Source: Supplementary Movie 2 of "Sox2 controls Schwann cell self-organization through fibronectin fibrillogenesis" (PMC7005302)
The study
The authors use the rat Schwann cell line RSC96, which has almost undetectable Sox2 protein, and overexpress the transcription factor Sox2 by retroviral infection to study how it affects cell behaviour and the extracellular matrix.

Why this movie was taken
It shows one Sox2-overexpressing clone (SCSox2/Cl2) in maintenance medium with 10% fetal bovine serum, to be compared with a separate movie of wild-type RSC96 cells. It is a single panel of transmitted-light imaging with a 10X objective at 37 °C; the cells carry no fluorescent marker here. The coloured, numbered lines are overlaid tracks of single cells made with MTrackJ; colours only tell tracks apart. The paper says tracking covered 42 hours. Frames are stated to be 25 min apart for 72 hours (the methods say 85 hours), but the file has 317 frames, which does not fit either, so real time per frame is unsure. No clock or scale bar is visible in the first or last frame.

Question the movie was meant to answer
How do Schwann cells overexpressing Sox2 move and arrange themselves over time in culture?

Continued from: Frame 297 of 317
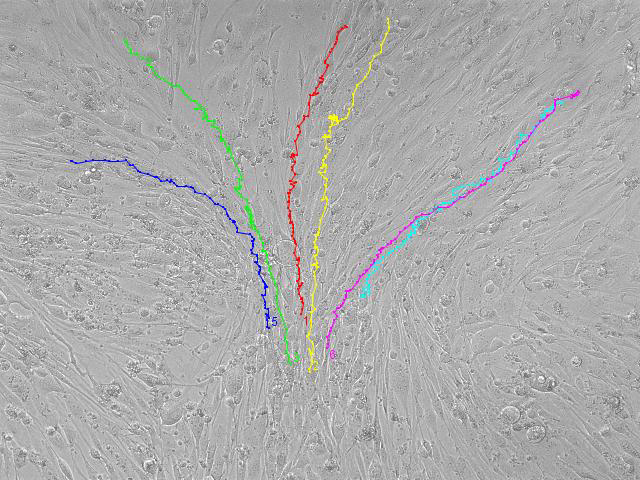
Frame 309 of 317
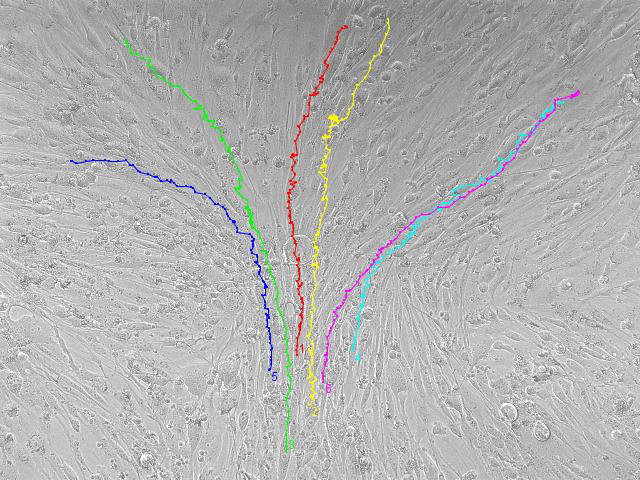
The Sox2-overexpressing cells are now passing through the waist rather than only gathering at it. Cell 3 resumes its run after a brief pause, moves fastest up to about frame 305, and enters the lower stream well ahead of the others. The six cells, once spread across both flanks, now travel almost parallel along the stream's axis, including cell 4, which finally turns steeply downward beside cell 6. Their headings match the spindle cells around them, which again favours contact guidance, perhaps with traction passed between neighbours.

Pace remains individual: 5 advances fairly steadily, while 2 steps, jitters until about frame 307, then steps again. Cell 3's rapid passage means that crowding alone does not block movement through the waist.

The dark clump in the lower stream also slips downward, so it may be carried by the same flow. Large rounded bodies on the right flank barely shift, arguing against field drift. Local alignment probably channels migration while individual adhesion cycles set speed.

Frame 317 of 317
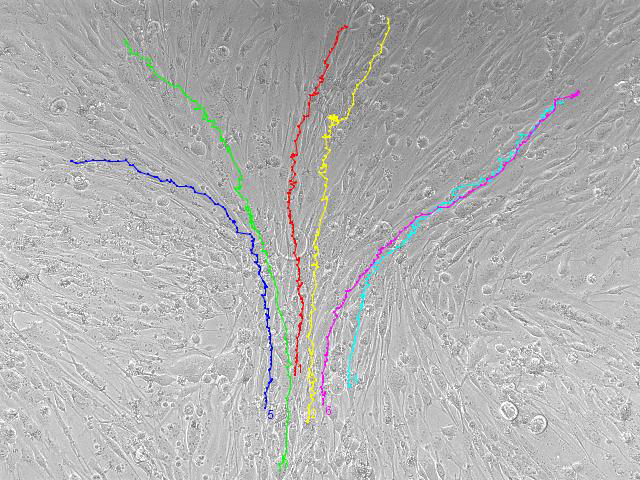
The Sox2-overexpressing cells end as an aligned but still moving mosaic, with all six tracked cells travelling down the stream in the waist or just beyond it. Cell 3 surges until about frame 311, pauses, then steps on again near the end, while 5 and 4 gain most ground, about twice as much as 1, 2 or 3. The leader's pause without a loss of heading again suggests that neighbours set the axis and each cell's adhesion and contraction set the pace. Large rounded bodies on the right flank shift only slightly.

At the stream's lower left edge, where differently angled spindle cells meet, two broad, flat granular cells lie edge to edge instead of joining either direction. Just above them a smooth patch becomes clearer, crossed by thin threads. Diverging traction could be opening a small gap there, but a very thin cell spreading into the space could look the same.

Overall, these cells migrate individually along shared local directions. Whether Sox2 causes this through cadherin or matrix needs the wild-type comparison.

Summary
These Sox2-overexpressing Schwann cells organise themselves by crawling, touching and turning into line with neighbours. At frame 1 they form a crossing network with bare gaps. By frames 39-52 many gaps have closed and spindle cells form a central stream fanning at both ends. Local order spreads across the flanks by about frame 119, and joins between differently angled domains are partly smoothed by frame 152; a local alignment score (0 random, 1 parallel) rises from about 0.20 to 0.38 by then and stays near 0.35. The pattern persists while its members move. In the tracked part, from about frame 199, six cells converge from the upper fan and both flanks, curve into the stream by frames 267-297 and travel down it almost in parallel by frames 309-317. Each keeps its own pace, with pauses and surges. Contact guidance probably sets the axis, while adhesion turnover and contraction set speed. Some cells divide (probably at frames 1-5 and 131-142), so growth adds to crowding; cadherin contacts and deposited matrix are not visible. Frame intervals are uncertain, so I give frames rather than hours.

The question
The movie largely answers this for the clone: the cells migrate persistently but unevenly along local alignment, and together build a stable mosaic of parallel streams. Frames 1, 52 and 119 show order emerging; frames 233-317 show cells from separate starting points turning onto a shared direction. They do not move as one locked sheet, since neighbours pass each other and some bodies travel the opposite way. Six chosen tracks may exaggerate convergence. In the paper's wild-type movie, cells stay short, separate and clumping, the alignment score stays low (0.17 falling to 0.13), and tracked cells loop and double back. That supports a Sox2 effect, but the wild-type field starts much sparser and each movie shows one field, so density and clonal differences remain possible. In other work, Sox2 stabilises N-cadherin junctions so that Schwann cells migrate as cords, while contact repulsion pushes them outward (PMC11052573); neither is measured here.

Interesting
First, fibronectin may be what lets the cells share a direction. In companion movies without fibronectin in the medium, this clone still aligns (score 0.17 to 0.34), whereas its fibronectin-knockout version does not (0.21 to 0.16) and its tracks wander. Here cells 4 and 6 follow nearly the same route at different speeds (frames 233-297), as a matrix trail or aligned neighbours would allow. The shared route is clear; its cause is not, and the knockout field starts sparser. Live fibronectin labelling, density-matched cultures and reseeding knockout cells on decellularised matrix would test it.

Second, granular clumps travel along the cell axis in both directions (frames 152, 193, 275), sometimes loosening, and one dark body reverses at about frame 155. Carriage by adherent cells is likely; debris clearance by engulfment is possible. Live/dead dyes, apoptosis markers and membrane labels would separate these.

Third, a broad flat cell rounds up, splits into three lobes and re-spreads (frames 128-142), and another forms a pair that becomes one sphere again (frames 55-66). Abnormal or failed divisions could produce the broad flat cells that lie among the spindles. I am fairly sure of the shapes, unsure of the link. Labelled chromatin and membranes would show it.

